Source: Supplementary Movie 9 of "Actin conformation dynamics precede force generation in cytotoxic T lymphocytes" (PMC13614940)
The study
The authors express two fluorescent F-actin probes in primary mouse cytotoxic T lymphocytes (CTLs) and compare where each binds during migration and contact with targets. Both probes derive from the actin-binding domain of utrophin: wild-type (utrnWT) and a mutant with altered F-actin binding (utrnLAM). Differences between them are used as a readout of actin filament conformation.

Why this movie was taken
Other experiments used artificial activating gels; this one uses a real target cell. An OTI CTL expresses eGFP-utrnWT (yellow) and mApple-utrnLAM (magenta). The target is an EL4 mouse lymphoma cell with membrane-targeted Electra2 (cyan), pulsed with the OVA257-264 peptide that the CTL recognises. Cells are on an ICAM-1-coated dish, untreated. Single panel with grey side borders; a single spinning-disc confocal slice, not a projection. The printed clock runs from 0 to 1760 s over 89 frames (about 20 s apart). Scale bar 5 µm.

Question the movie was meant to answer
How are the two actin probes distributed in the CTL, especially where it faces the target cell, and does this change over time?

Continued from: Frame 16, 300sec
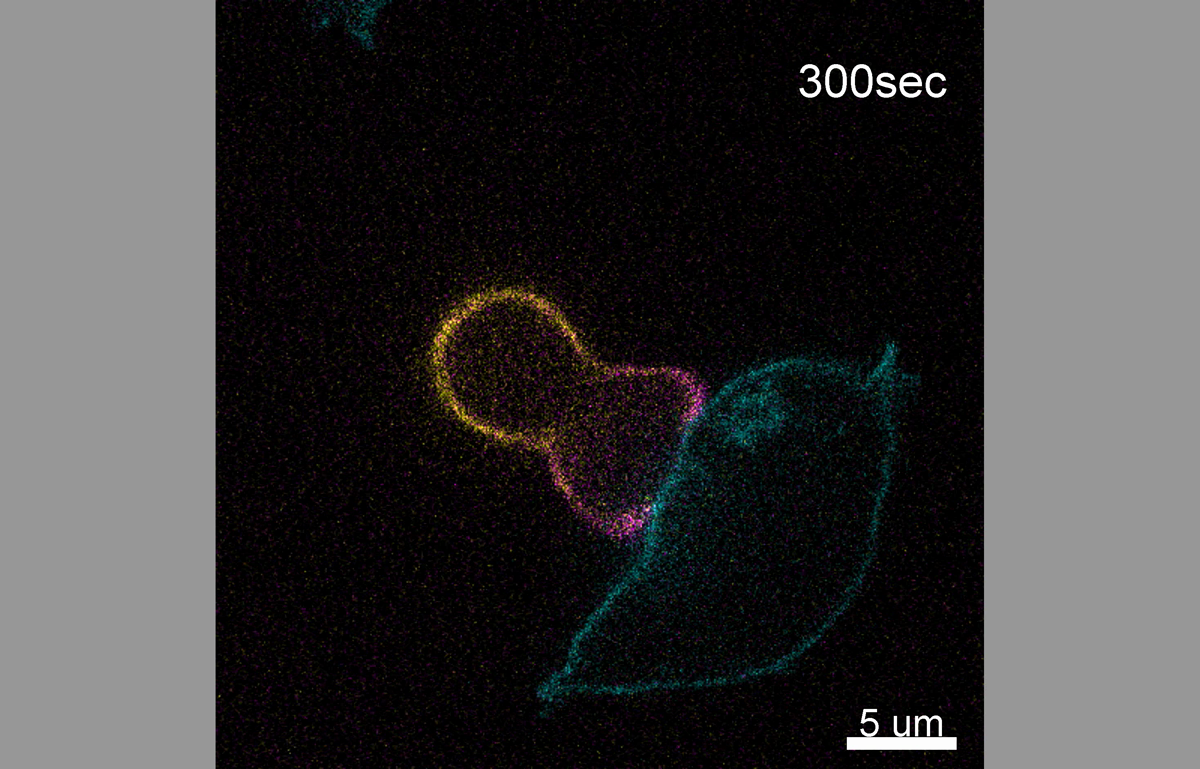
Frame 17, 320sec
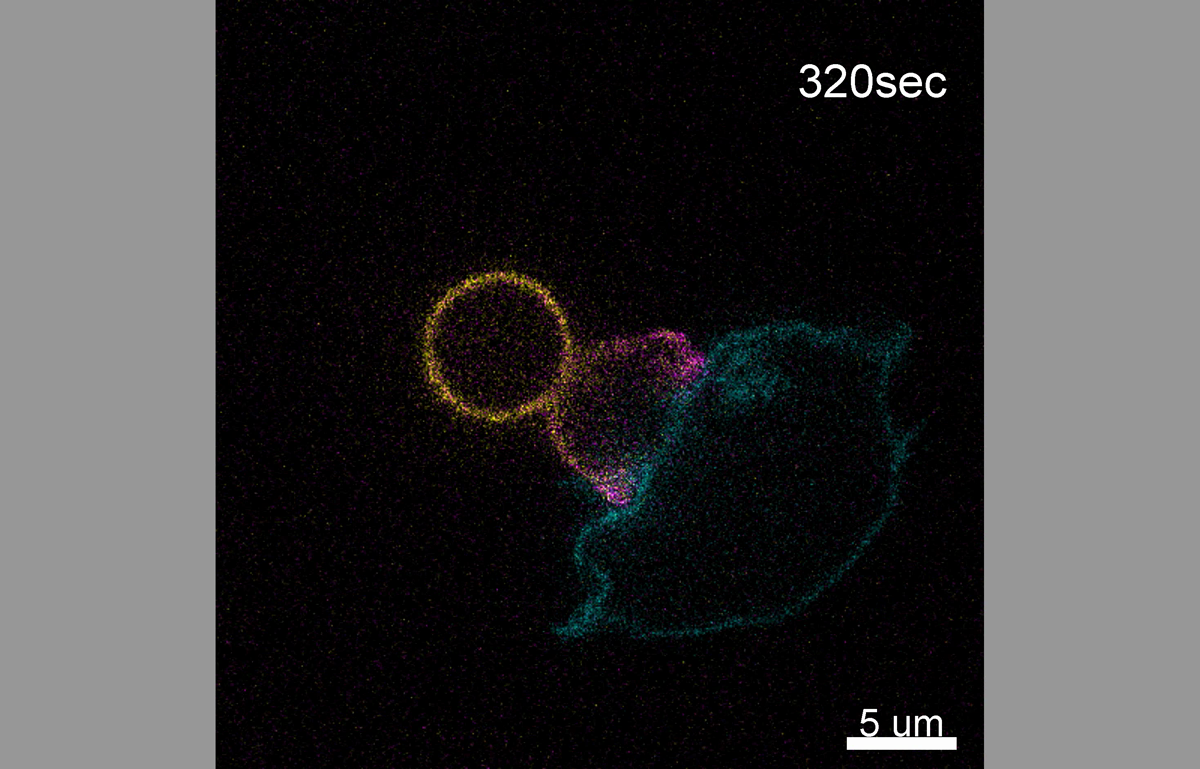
The CTL has carried its constriction further: the rear is now a nearly perfect sphere about 6.5 µm across, and the waist has narrowed from about 4 to 3 µm. A projection of the same pair shows the same narrow waist, so the constriction involves the whole cell and is not made by the slice. A utrnWT-rich cortex crosses the waist here, where the two lobes were openly continuous at 300 s. This is probably the sphere's own rim, with the slice passing just above or below a still-open neck, rather than a contractile band, so the lobes need not be separate. Contraction around the neck, with tension and internal pressure rounding the rear, remains likely. The rear may hold the nucleus, which is unlabelled.

utrnLAM brightens at both contact edges while the centre stays sparse, and the interface lengthens back to about 7 µm, so the synapse persists despite the constriction. The lower CTL edge now sits in a fold of EL4 membrane, with faint membrane on its outer side. It may be pushing in, or the target may be wrapping it.

The EL4 cell buckles just below the contact as its lower tip withdraws, but its membrane shows no clear break.

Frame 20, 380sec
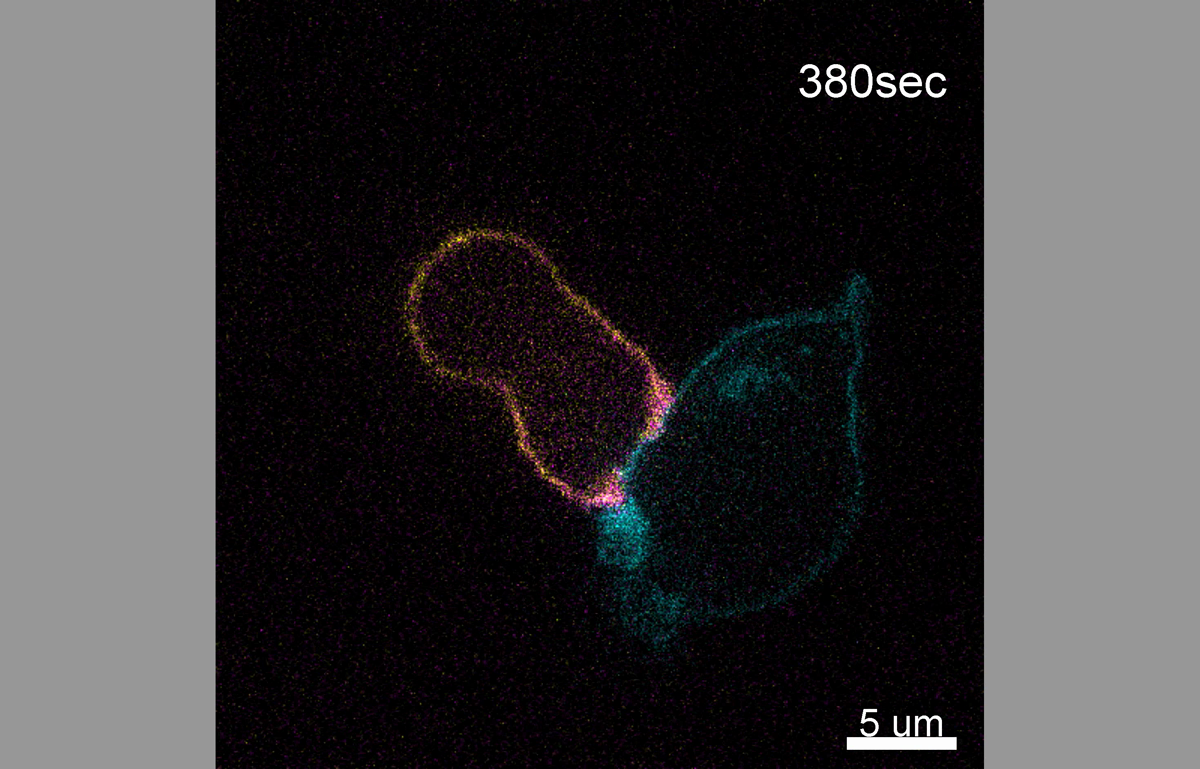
The CTL is relaxing its constriction and reopening into a continuous body, still attached to the EL4 cell. The neck widens gradually, from about 3 to 3.5 µm by 340 s, then to a little over 5 µm by 360 s, where it stays. Weaker neck contraction, or cytoplasm or nucleus pushing through, could explain this, although a deeper slice may exaggerate it: in a projection of the same pair the neck widens too, but the rear keeps its rounded shape. The lobes are openly connected again by 340 s.

The synapse survives: the projection now shows actin surrounding an actin-poor centre filled with target membrane, which confirms the ring inferred from the edge patches. In this slice the contact shortens from about 7 to 5.5 µm and its sparse centre narrows between the edge patches. utrnLAM stays enriched at those edges, but utrnWT now overlaps more there and mixed signal covers the flanks, so segregation is softening. The rear remains utrnWT-rich, though dimmer.

The EL4 cell's dense membrane cluster enters the slice as a knob against the synapse edge while its lower tail withdraws, without a clear membrane break.

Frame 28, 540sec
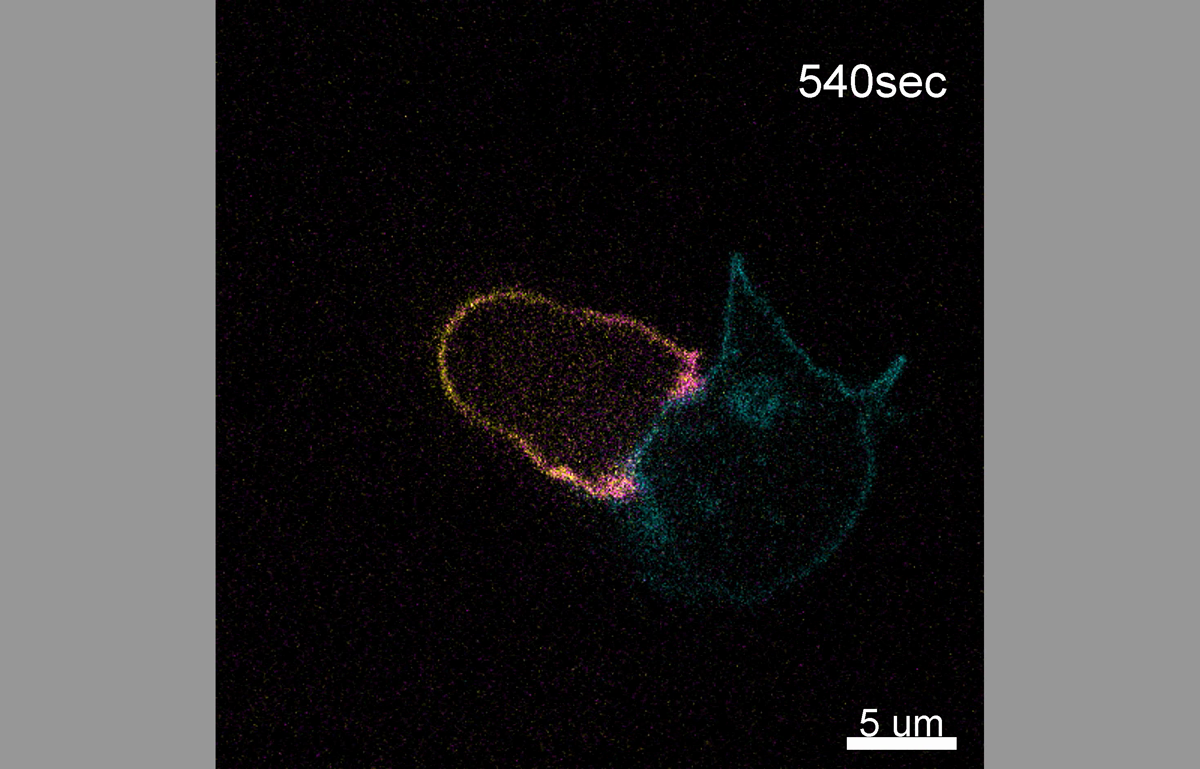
The CTL becomes one tapered body in this slice, but its constriction is only partly gone. The neck stays near 4.5 µm until 440 s. Its lower side then smooths by 460 s, and the other side by 520–540 s, while the cell shortens from about 13 to 11 µm and swings around the target. A projection of the same pair shows the rear still as a sphere with its own rim, overlapping the front lobe, through 540 s. The two lobes therefore probably lie at different heights, and the slice follows a flank that joins them. Loss of neck tension may let contents flow forward, but neither force nor flow is measured here.

The ring-like synapse survives this remodelling, with dense actin at both edges and a sparse centre. The edges mix around 460 s and regain some utrnLAM by 520–540 s, but not the dominance of 180–320 s, so the softening seen at 380 s largely persists. utrnWT still marks the rear, with a mixed patch along the lower flank.

The EL4 cell extends and withdraws a lower process, then rounds, leaving two pointed protrusions away from the contact. Rounding could be motility or early injury, but there is no blebbing or clear membrane break.

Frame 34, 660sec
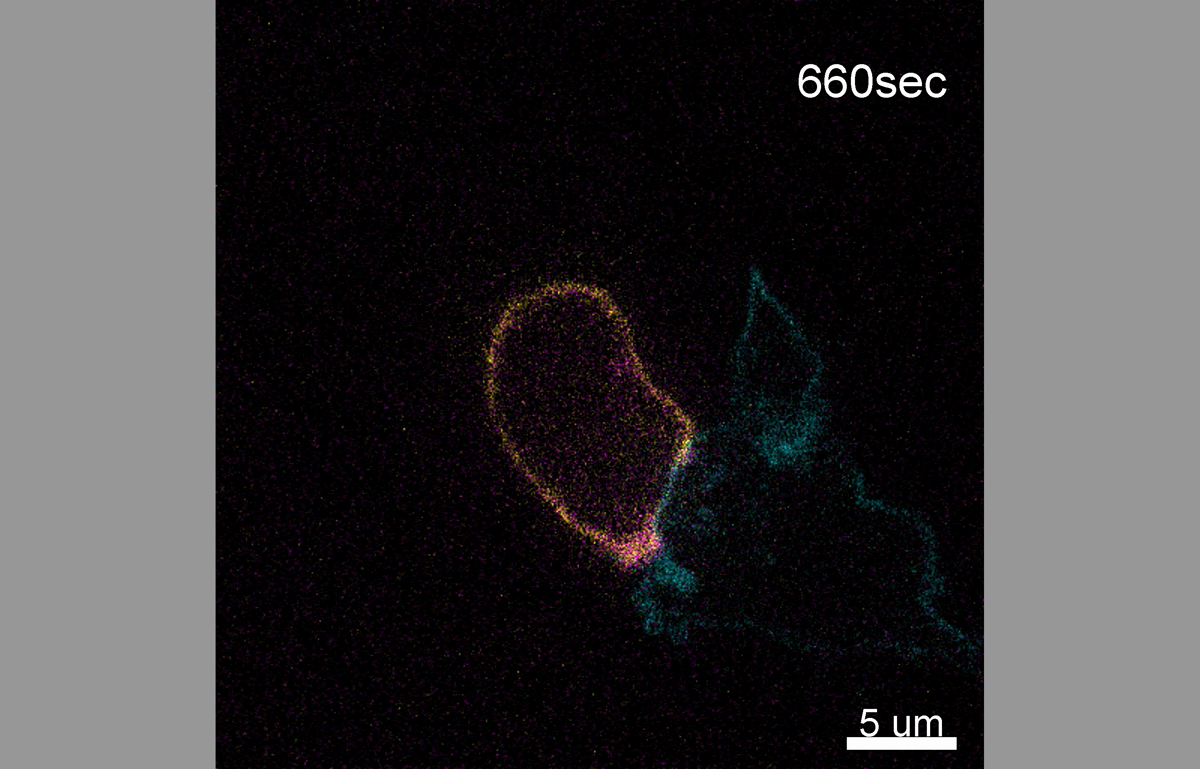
The CTL is keeping its synapse while pivoting on its target. The contact stays about 5–6 µm long with a sparse centre, but shifts about 3 µm along with the moving EL4 cell, so the CTL tilts. One flank indents again from 600 s, probably through bending or local cortical contraction. Dense, partly utrnLAM-rich patches persist at both edges until 620 s. The upper patch then thins and becomes more mixed with utrnWT, while the lower stays dense. This lopsidedness probably comes from an uneven cut through a tilted ring: a projection of the same pair at 660 s shows a complete oval of dense actin around a centre filled with target membrane, which directly supports the ring-like synapse. The rear remains relatively utrnWT-rich, though mixed signal covers more of the flanks.

The EL4 cell re-spreads into a broad, pointed body by 640 s, so its rounding at 540 s was probably motility rather than injury. Within the next 20 s its outline abruptly crumples, pinches into an upper pouch and gathers membrane beside the lower synapse edge. The projection shows one continuous, spread cell, so the slice is probably grazing its folded surface and this is not evidence of early killing.

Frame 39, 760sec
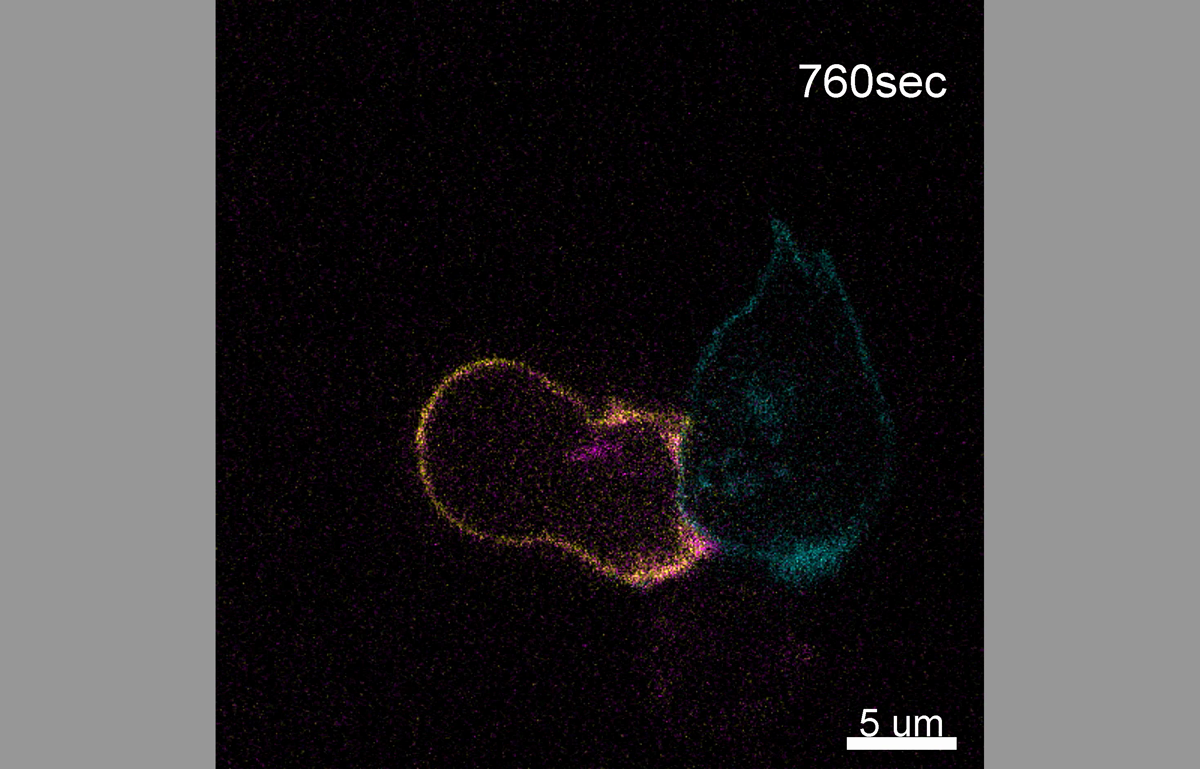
The CTL swings its rear roughly 40° around an almost fixed contact, showing that the synapse can anchor substantial remodelling. The contact stays about 5–6 µm long. The upper patch is dense again by 680 s, though mixed rather than utrnLAM-dominated, and both edges frame a thinner centre. A projection of the same pair shows these edges as opposite sides of one actin ring at 700–740 s. By 740–760 s, actin also spreads from these edges onto the front lobe's flanks, probably as local protrusion or ruffling. A waist re-forms from 720 s, separating this mixed front from the rounded, utrnWT-rich rear; cortical contraction is again likely.

A utrnLAM-rich internal focus enters the slice, faint at 660 s and clear by 700 s, then elongates near the waist. It is not new: in the projection, a group of such puncta lies deep in the rear from 280 s and at the rear's front side by about 440 s. Several puncta with little utrnWT fit mApple accumulating in lysosomes, where eGFP would be quenched; pericentrosomal actin remains possible.

The EL4 cell regains a smooth, continuous outline and withdraws its lower process, which again argues against killing at 660 s. A faint utrnLAM-rich haze below the pair may be another probe-expressing CTL or out-of-plane actin.

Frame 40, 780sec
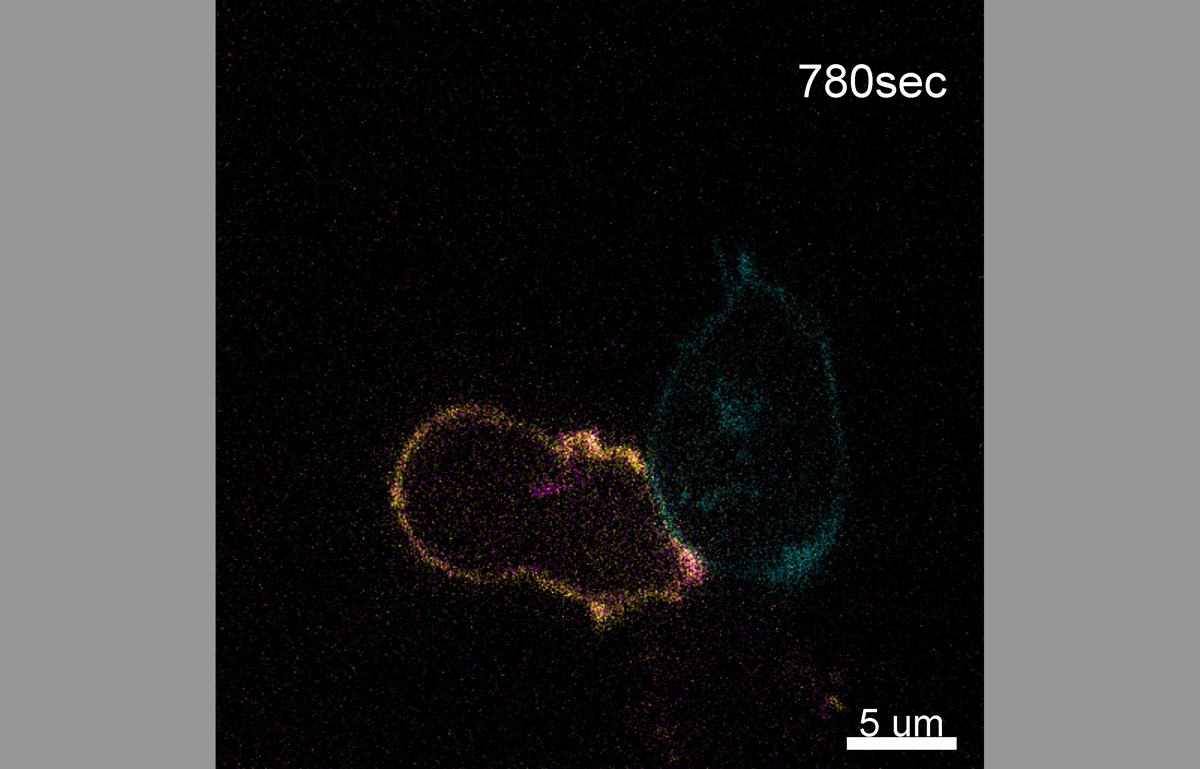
The CTL keeps its grip on the EL4 cell while actin on its flanks breaks up into discrete protrusions. The broad actin band along the upper flank is now two rounded bumps, and the thick lower-flank band has thinned to a short spike. Both probes label these structures, with utrnWT prominent, so protrusion need not be utrnLAM-dominated. Local assembly or small cortical bulges could produce them, but their function is unclear.

The synapse stays nearly 6 µm long but tilts as the EL4 cell shifts about 1–2 µm toward the CTL and the CTL's rear moves about 2 µm. The upper contact edge becomes mixed, while the lower edge remains dense and utrnLAM-rich. This lopsidedness is again likely to reflect how the slice meets the turning ring, because a projection of the same pair shows dense, ruffled actin along the whole interface.

The internal utrnLAM-rich focus shrinks and moves with the rear. A small mixed spot now joins the haze below, modestly favouring another probe-expressing CTL. The EL4 cell rounds its upper body but remains without a clear break.

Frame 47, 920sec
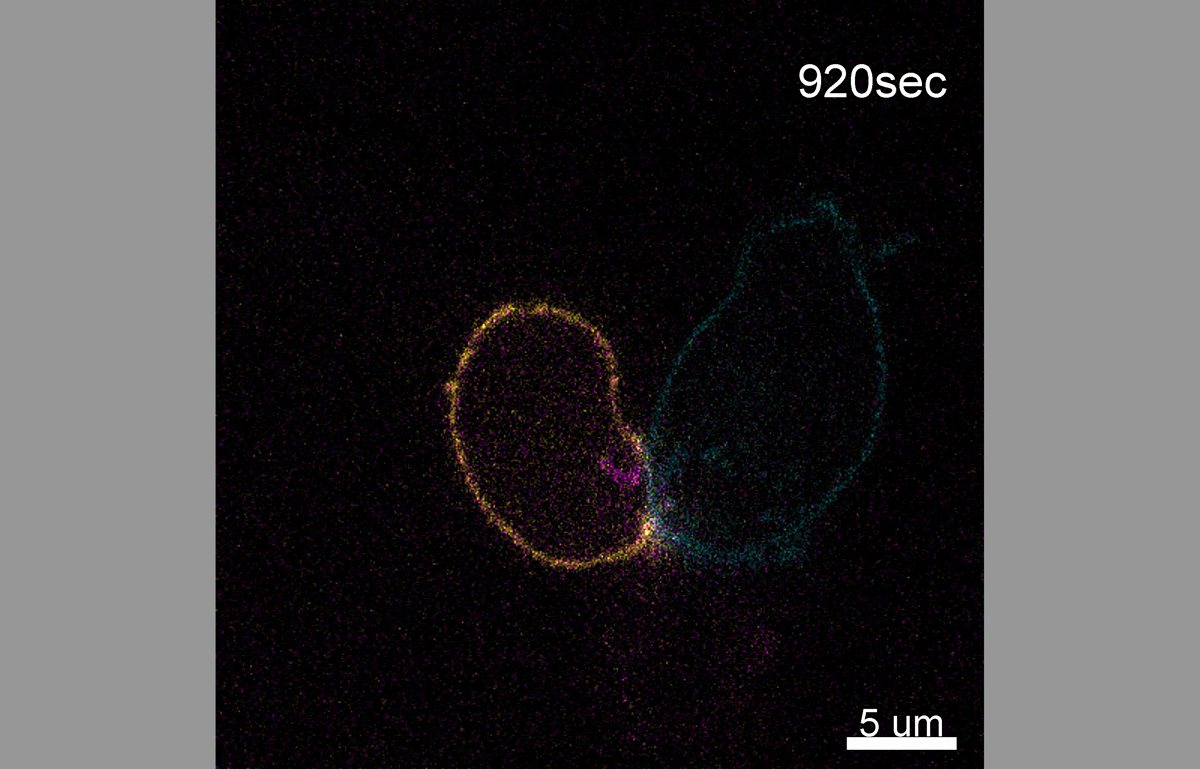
The CTL is reorganising its interior toward the synapse while bending over its target. The internal utrnLAM-rich focus, about 5 µm from the interface at 780 s, reaches its inner side by 840–880 s and stays about 1 µm away. In other CTLs, the centrosome moves from the uropod to the synapse with the lytic granules, taking about 6 min on average after contact (PMC4448150); here arrival takes 12–13 min. With almost no utrnWT there, lysosomal mApple travelling with granules is plausible, though pericentrosomal actin remains possible; neither granules nor release is visible.

The rear swings roughly 50° by 880 s, the lower side of the waist smooths out, and the cell becomes bean-shaped. The flank bumps merge and shrink into the upper contact edge. Both edge patches become smaller and mixed, so cortical segregation weakens. mApple bleaching contributes, but in a projection of the same pair the utrnLAM share has fallen at the front since early contact without falling at the rear, so the front actin probably changed too. The contact in this slice shortens from about 5.5 to 4 µm, but the projection still shows a dense band along the interface, so loosening is not shown.

The EL4 cell broadens and loses its basal fold; spreading or a changed slice could explain this, and its outline shows no clear break.

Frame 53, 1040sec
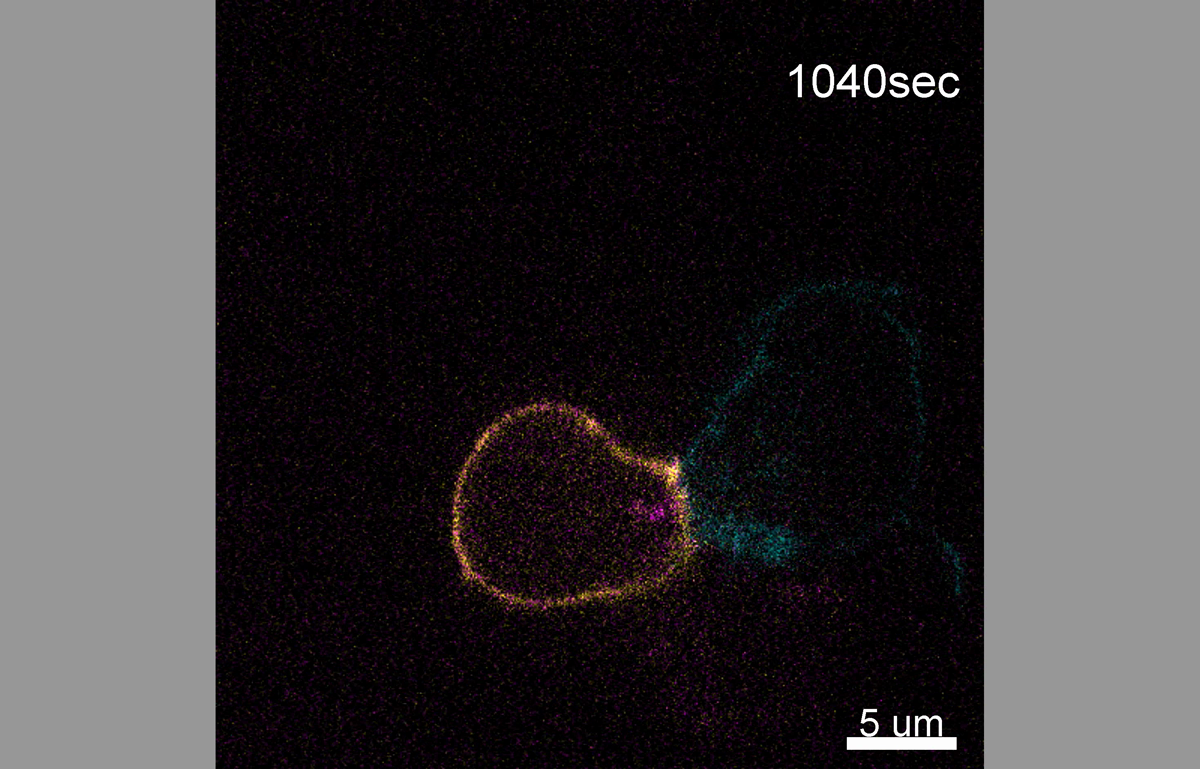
The CTL unbends and re-centres its body behind the synapse. The rear swings back by roughly 40–50°, while the interface shifts about 1.5–2 µm with the EL4 cell and is still about 4 µm long in this slice. The internal utrnLAM-rich focus follows it, staying 1–1.5 µm behind. This supports stable docking, as expected for centrosome-associated organelles, but still does not identify it.

The CTL pushes a foot under the EL4 cell at 940–980 s, with a utrnLAM-rich tip. The foot then leaves the slice, but a projection of the same pair shows that it is not withdrawn: it broadens by 1040 s into a lobe bearing a dense, mixed actin patch. The synapse is therefore extending to another height, and this slice increasingly cuts only its edge. Here actin thickens in a lip at the upper contact by 980–1020 s and condenses into a bright, mixed corner by 1040 s, with a thin rim across the interface and a weak lower edge, so the shape of the ring cannot be judged from it.

The EL4 cell's dense membrane lies beside the contact while its lower outline becomes patchy. The projection shows a continuous body, so a grazing slice is more likely than injury, and no blebbing is visible.

